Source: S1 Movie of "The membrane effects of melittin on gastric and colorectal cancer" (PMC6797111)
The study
The authors treat three human cancer cell lines (AGS gastric; COLO205 and HCT-15 colorectal) with melittin, a cationic, cytolytic peptide usually studied over hours, and examine the cells over short times by light, fluorescence, confocal, atomic force and scanning electron microscopy.

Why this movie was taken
It is the light-microscopy time course for the AGS line. Cells were seeded overnight on poly-D-lysine-coated glass coverslips and imaged in PBS on an inverted light microscope (Nikon Eclipse TS100). There is one panel, with no stain or fluorescent marker. The matching figure uses 20 µg/mL melittin and covers a 15-minute time course, with an image before addition and others from 30 s to 15 min after it. The end frames show no clock or scale bar; the frame interval, the exact time span of the file and the frame at which melittin is added are not stated.

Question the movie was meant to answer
Does the appearance of AGS cells change after melittin is added, and if so how, where on the cell and how soon?

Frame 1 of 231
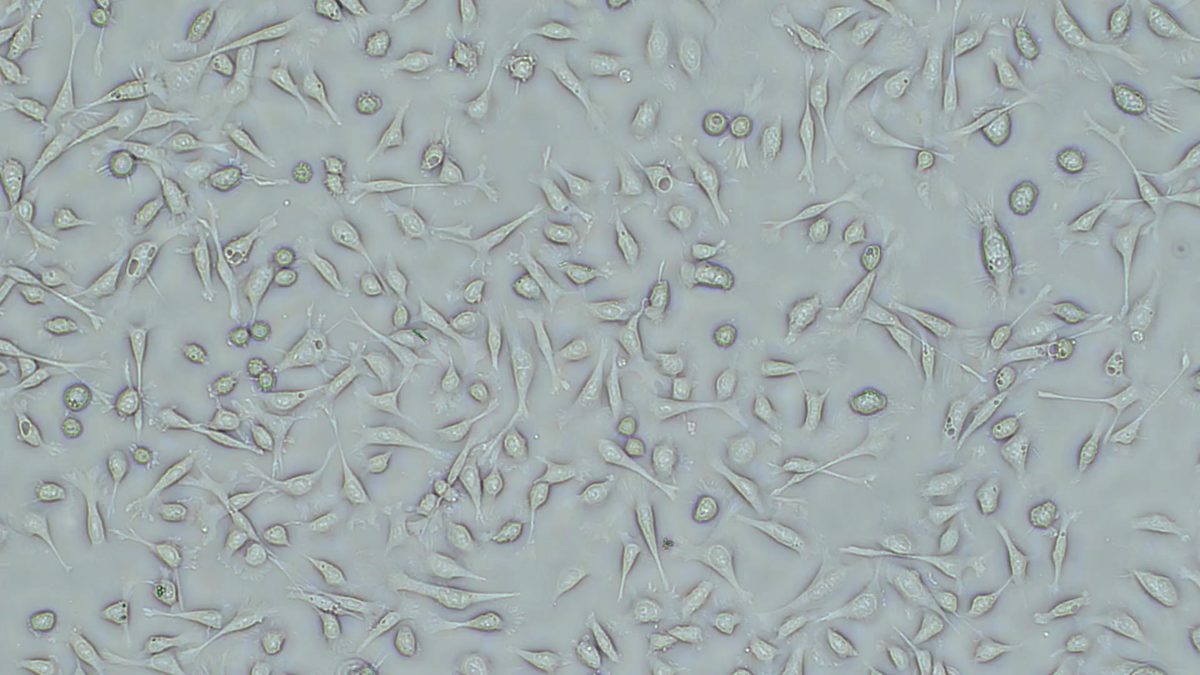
These AGS gastric cancer cells are adherent and mostly intact, with each shape set by a balance between grip on the poly-lysine-coated glass, actomyosin tension and a plasma membrane that keeps ions and water in check. Most cells are spindle-shaped or polygonal, with long tapering processes, smooth outlines and no obvious blebs, as expected of a sealed membrane over a working cortex. Without stain, contrast comes from thickness and refractive index: thin processes look faint, while rounded cells stand out with dark rims.

The population is not uniform. Scattered cells are round, and could be loosely attached, mitotic or dying. A few round cells already carry small beads or blebs on their surface, a few hold large vacuoles, and several have fans of fine fibres around a narrowed body, probably retraction fibres left where the edge pulled back while its adhesions held. Serum-free, perhaps calcium-poor PBS may contribute, so these features cannot be credited to melittin by themselves.

Melittin is a cationic amphipathic helix that, in other membranes, binds the outer leaflet and opens pores, letting ions and water cross. The experiment asks whether such damage soon shows as swelling, blebbing, retraction or loss of contrast. This frame looks like a pre-treatment baseline, though the time of addition is not given.

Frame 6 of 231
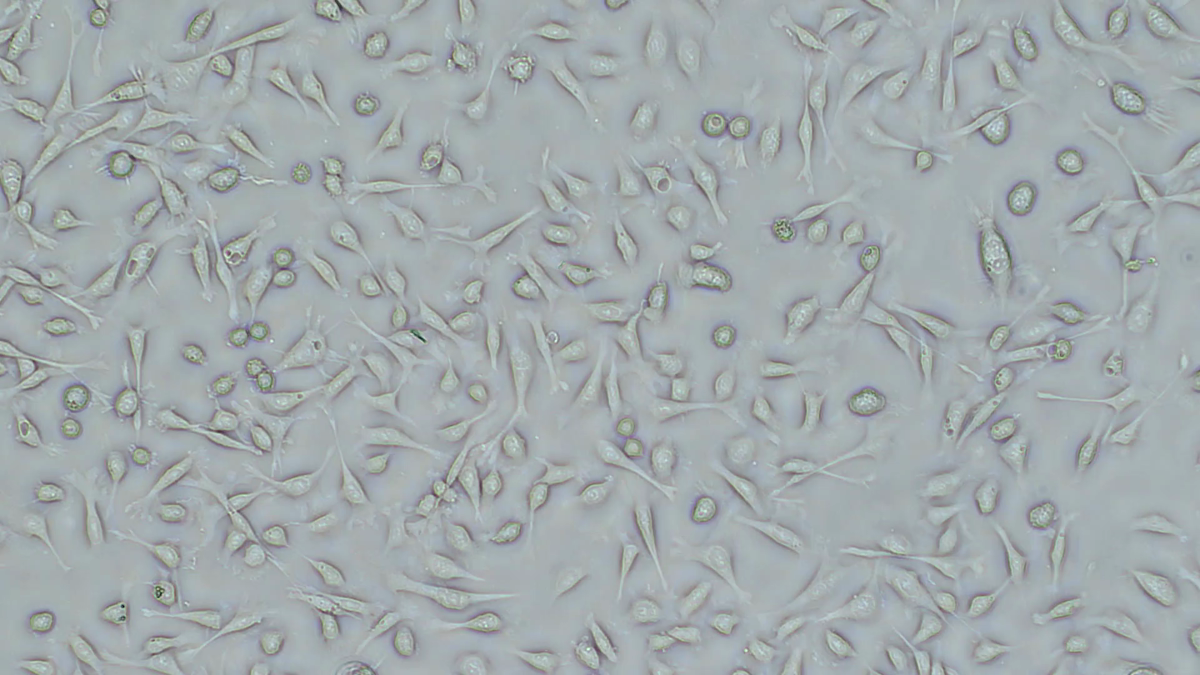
The attached AGS cells are still holding their shape. Spindle bodies, tapering processes and retraction fibres keep the same outlines and anchor points, and no blebs, swelling or general retraction have appeared. Adhesion and cortical tension therefore remain in balance, and any membrane damage is still too slight to see in unstained cells.

What changes is the fluid above them. After several static frames, a round cell abruptly appears on bare glass beside a spindle cell, while a dark particle disappears and small fragments turn up elsewhere. No attached cell occupied that spot, so the newcomer is probably a loose cell carried in by flow rather than a cell rounding up. Such a disturbance would fit melittin being pipetted in, though the frames cannot prove it.

The slightly weaker contrast and fainter vacuoles are shared across the field and may reflect a focus or lighting shift, so they are not yet evidence of leakage.

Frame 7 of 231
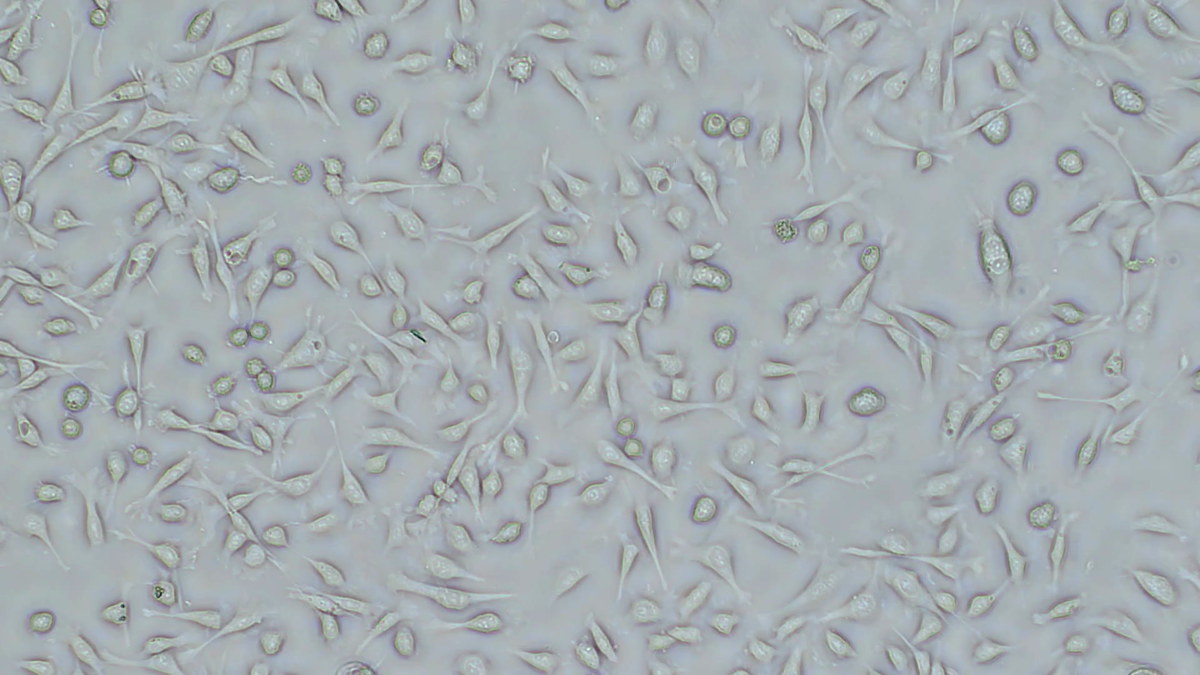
The attached AGS cells still hold their shape over this single step. Spindle bodies, long processes and retraction fibres keep the same outlines and anchor points, and the vacuoles in rounded and spindle cells keep about the same size. Nothing shows swelling, blebbing or detachment, so the cortex and adhesions are still carrying their load.

The only clear movement is in the fluid: small out-of-focus bodies shift or appear above the cells, including one beside the large, granular spindle cell. They are probably debris still drifting after the earlier disturbance, not material shed by these cells, whose edges stay intact.

If melittin has already arrived, this lack of change does not rule out early binding or small pores. In other membranes, peptide can accumulate and ions can leak before volume or shape changes enough to be seen without stain. Equally, the peptide may not yet have reached these cells.

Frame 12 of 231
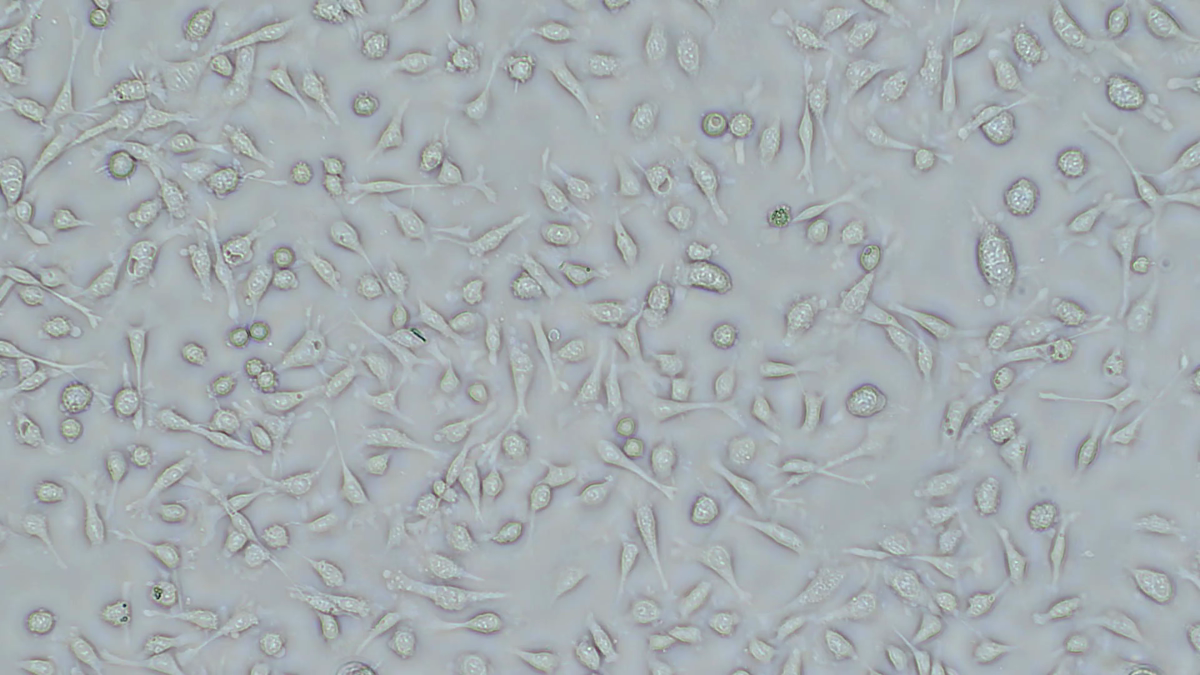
The AGS cells are now probably losing control of their volume as the plasma membrane starts to leak. Over a few frames, gradually at first and then more clearly, many cell bodies turn coarsely granular and their smooth edges become knobbly. The large granular spindle cell broadens, and pale, rounded protrusions appear at its tapered lower end and beside a few other cells, looking like blebs where membrane has lifted off the cortex.

Melittin pores would explain this: ions and water enter, the cell and its organelles swell, and diluted cytosol makes granules stand out. A focus shift could sharpen granules but would not widen cells or create blebs. The timing, soon after the fluid disturbance, strengthens the case that melittin was added then.

The response is uneven: some slender spindle cells barely change, perhaps from differences in peptide exposure or membrane. Most processes stay anchored, so damage shows in the cell body before adhesion fails.

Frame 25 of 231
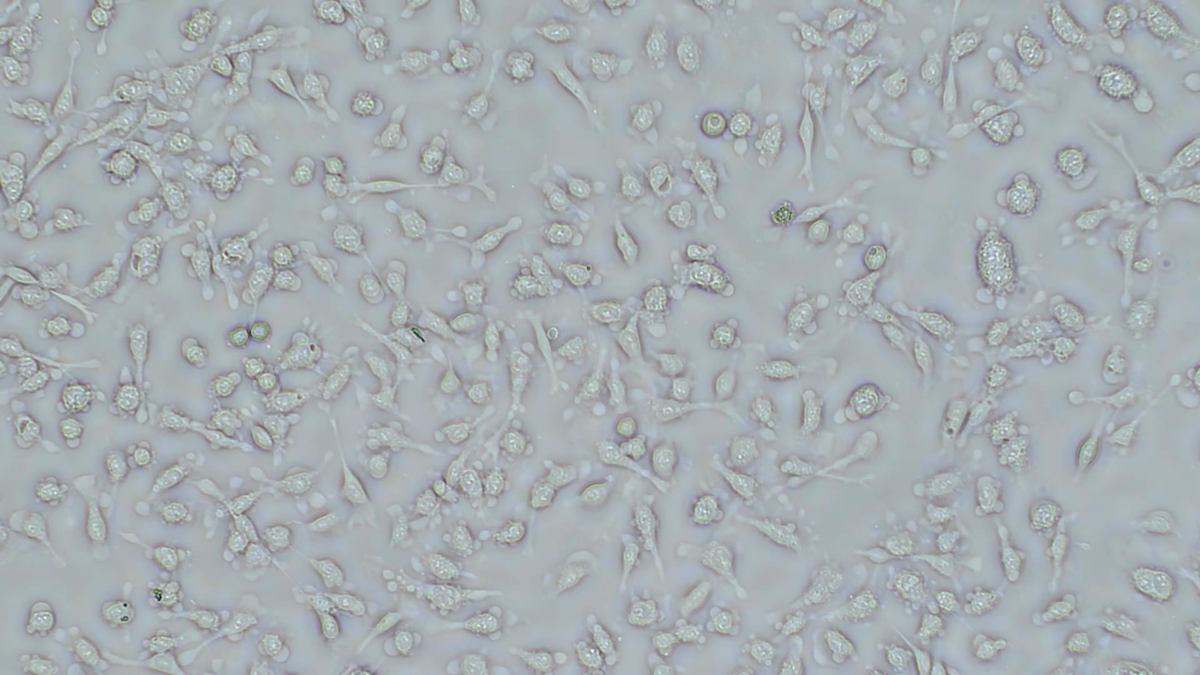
Blebbing has spread from a few cells to most of the AGS population, so plasma membrane is now separating from the cortex almost everywhere. Smooth, pale, nearly granule-free blebs enlarge steadily around round cells, often several per cell, while the granules stay in the body. They probably fill with dilute cytosol driven by water entry and cortical pressure, as expected if melittin has made the membrane leaky. The larger ones persist rather than retract, suggesting that a contractile cortex is not re-forming beneath them.

Thin processes are hit too: several end in round bulbs, often where the tip was anchored. The large granular spindle cell has lost its tapered ends, leaving a compact body with blebs at both poles, so its earlier broadening was not simple sustained swelling.

Many slender cells that seemed spared now bleb, so part of the unevenness was delay. A few small, refractile round cells still barely change, perhaps because they were already dead or differ in membrane state.

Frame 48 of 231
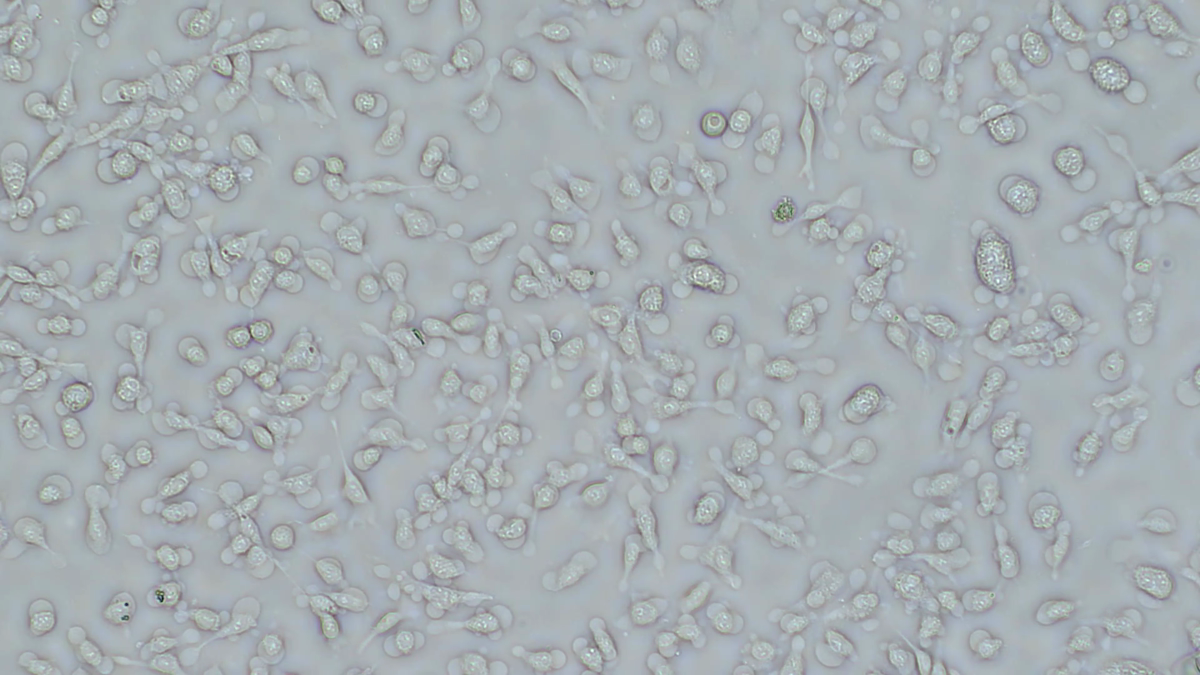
The AGS cells are moving from many small blebs to a few large ones, as their membrane peels off the cortex over wider areas. Knobbly round cells become smoother, and several now carry one or two broad, pale domes that cap the granular body. Neighbouring blebs probably merge as the attachments between them fail, or small ones drain into larger ones, which need less pressure to expand. Much of this happens early in the interval, with slower enlargement afterwards.

That the domes stay rounded suggests their membrane still holds back large molecules. Pores passing ions but retaining proteins would draw in water in this way, though unstained cells cannot show it directly. Granules remain in the body, so the cortex or inner cytoskeleton still confines them.

Bulbs on processes also enlarge, while many anchor points hold. Some small refractile round cells, which I suggested might already be dead, now turn granular or bleb, so they were delayed responders; at least one still looks unchanged.

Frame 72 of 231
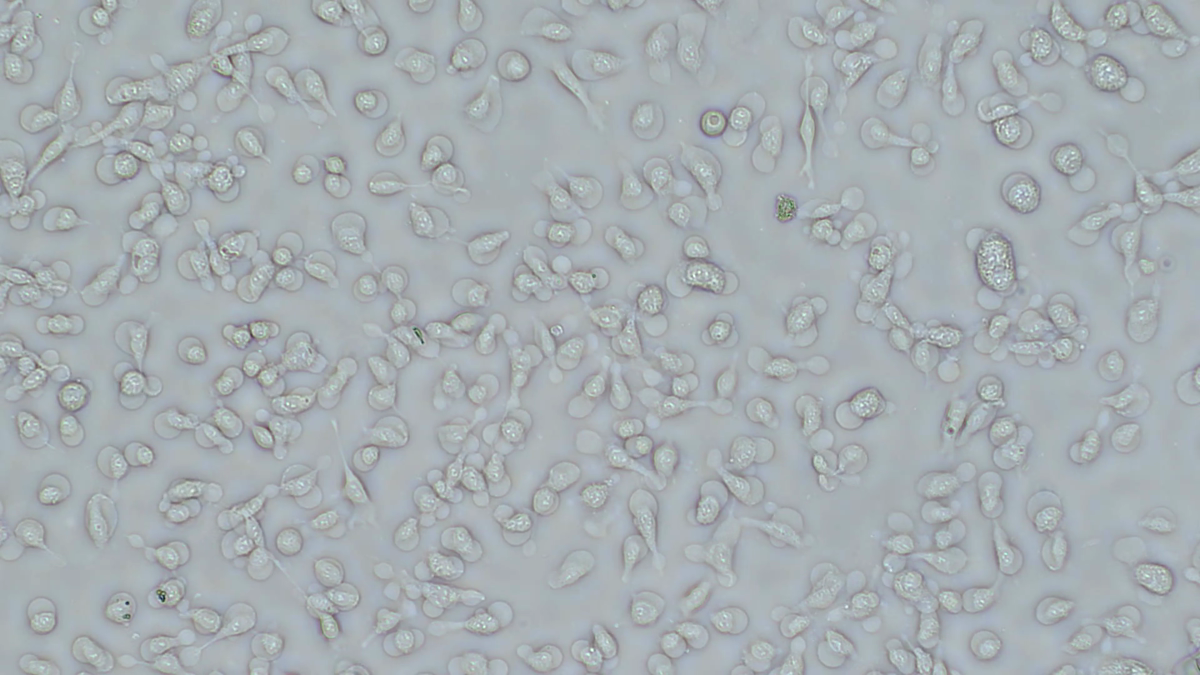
The AGS cells are now drawing in some processes while their blebs keep filling, so grip on the glass or support inside the processes is beginning to fail. Two crossed cells show this best: the gap between the granular body and the large bulb on the other side of their crossing closes gradually over the whole interval, and the stretched processes shorten with it. Only near the end do the bodies beneath pull into small dense clumps within their clear blebs. The slow approach suggests anchors that slip or peel while tension from remaining actomyosin or stretched membrane pulls them in, rather than one sudden break. A spindle cell on the same side of the field has also lost its thin tail and become oval by mid-interval. Many other processes still hold.

Elsewhere, pale domes enlarge gradually without obvious bursting. One granular round cell gains a broad dome early, which then grows more slowly, as expected if water entry continues while membrane tension increasingly opposes expansion. Domes still exclude granules, so the inner cytoskeleton still confines the body.

Several dark-rimmed, refractile cells become paler and granular, supporting a delayed response and probable dilution of their cytosol. One with a ring-like inclusion, perhaps a vacuole, remains almost unchanged.

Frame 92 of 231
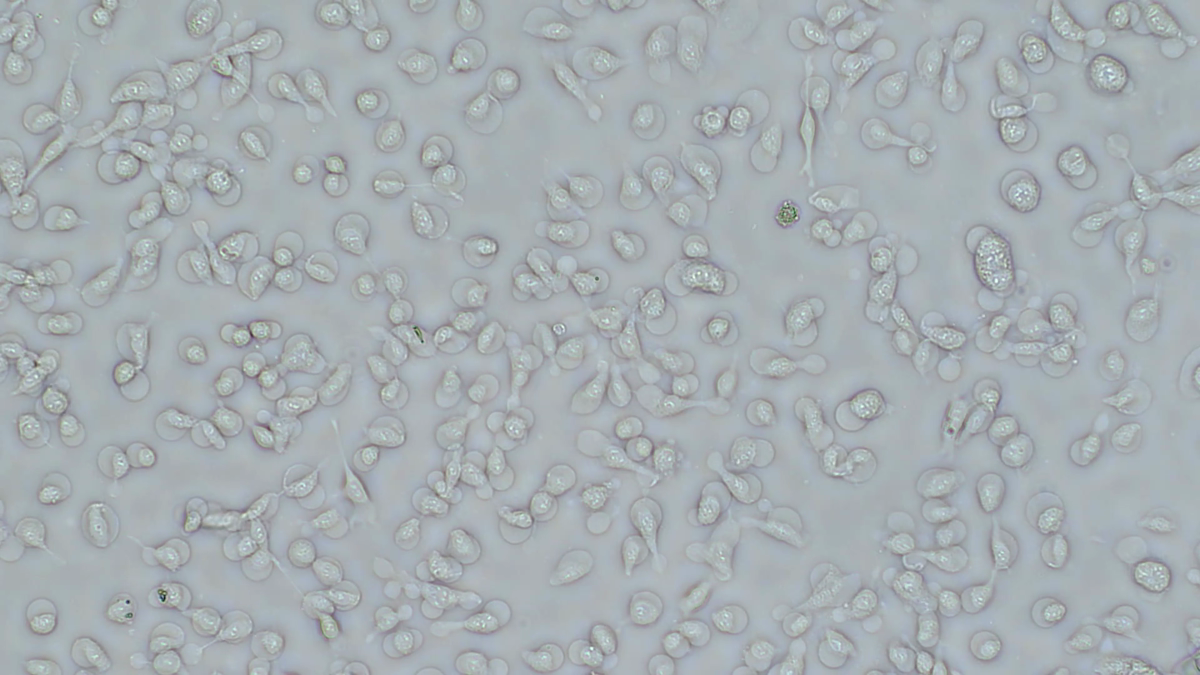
One of the most resistant round AGS cells now yields, while adhesion keeps failing locally. The dark-rimmed cell with the ring-like inclusion, almost unchanged until now, turns granular and knobbly within the first few frames of the interval, then grows small blebs that slowly enlarge to its end. It repeats the sequence its neighbours showed much earlier, so its membrane resisted for longer but then failed quickly. Resistance is not over: a few slender spindle cells still keep smooth bodies and long processes without blebs. Another dark, round cell gradually gains a pale dome, again consistent with water entry and cytosolic dilution.

Two joined cells swing around early on, then extend against a neighbouring branched cluster and largely stay there. They have probably lost most of their grip on the glass and are being pulled by a remaining tether or carried by fluid; directed crawling seems unlikely. Elsewhere, a spindle cell has drawn in its processes and become round.

Most domes persist, and one elongated body stays inside a wider, clear envelope, suggesting membrane separation along its flanks. One small bulb on a thin process disappears early, through rupture or drainage, but widespread bursting is not visible.

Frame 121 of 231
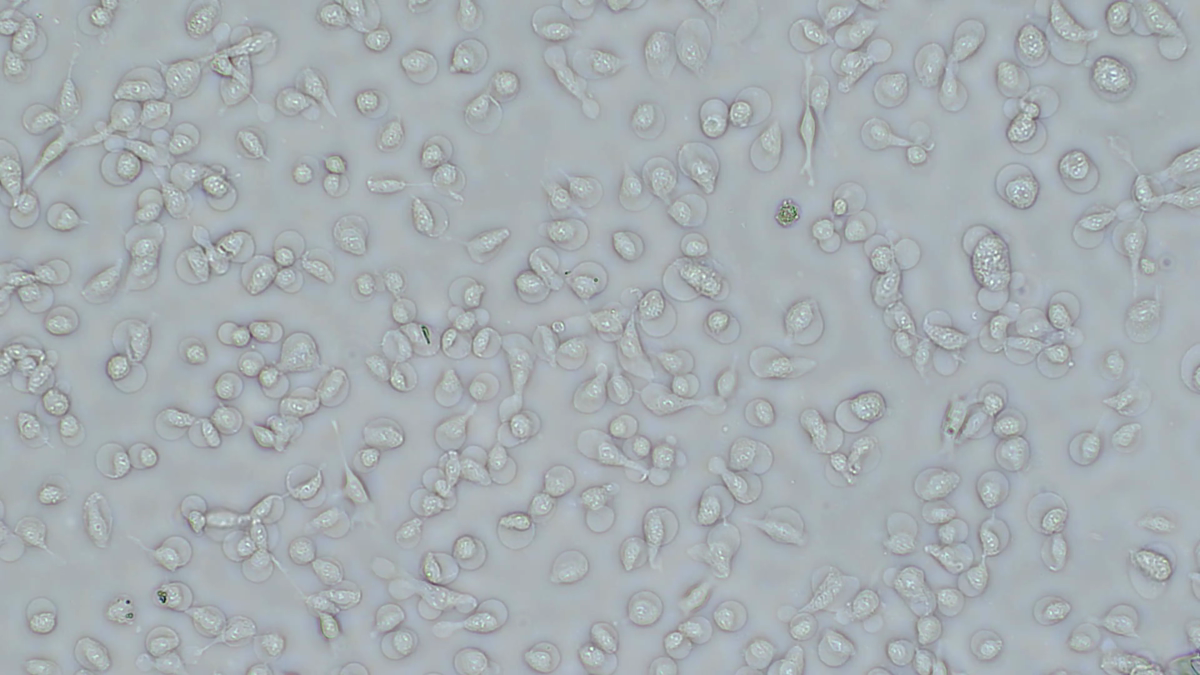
The AGS cells are now mostly losing their remaining stretched processes, as fluid gathers in fewer, larger domes. Beside the dark, granular loose cell that settled during the early disturbance, a pale elongated cell first narrows, then abruptly collapses into a small granular clump under a broad clear dome. The slow lead-in and sudden finish suggest that the last anchor or cytoskeletal support failed under tension, letting the inner body recoil while the detached membrane stayed rounded and at least partly sealed.

Elsewhere, the late-responding round cell with the ring-like inclusion gradually gathers several blebs into one broad dome, supporting bleb merging. A spindle cell loses its end bulb, leaving a pointed tip, and bulbs also disappear beneath a nearby chain of cells and on a process at the branched cluster. Some may have drained into the connected cell body and others ruptured; the frames cannot separate these.

Many established domes change little, so swelling is probably nearing a limit there, although the large granular oval cell still enlarges a bleb at its lower end.

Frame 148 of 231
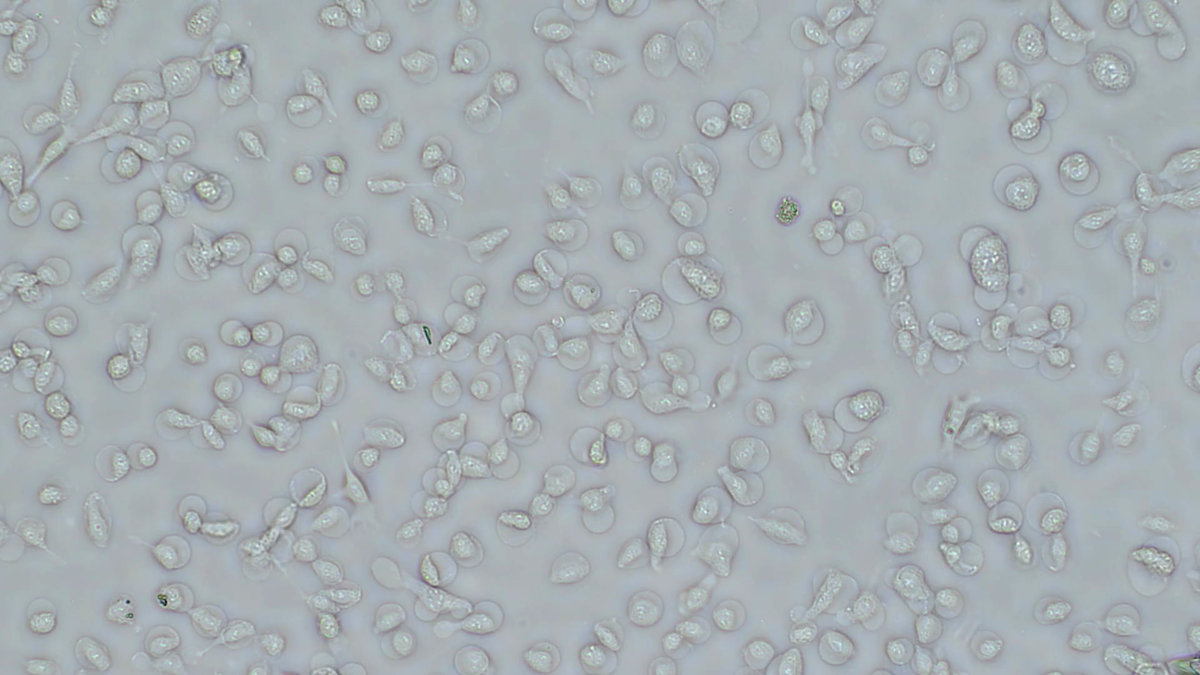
The AGS cells are now collapsing inside their membranes: granular bodies shrink or flatten while the domes around them mostly keep their size. In a pair joined by a thin bridge below the arched cluster, the lower cell is drawn toward its partner over the first half of the interval, and the partner's contents become a narrow band inside a round, clear envelope. It then swings slightly, so its grip on the glass is probably weak. Another stretched cell in the crowded centre ends as a granular crescent at the edge of a dome. Loss of the anchors that kept these bodies spread, with tension recoiling or bending what is left, would explain this better than further swelling.

Fresh responders still appear. The spindle cell above the dark loose cell, smooth and dark-edged until now, turns granular and grows its first blebs near mid-interval, and its process tips then swell into bulbs. Melittin damage is therefore still starting in single cells long after most have blebbed.

A cell at the end of the upper branched cluster balls up into a dense clump. In the arched cluster, the granular cell at the crown is squeezed down between its neighbours and crumples late on, while nearby envelopes remain, so compression is likelier than rupture.

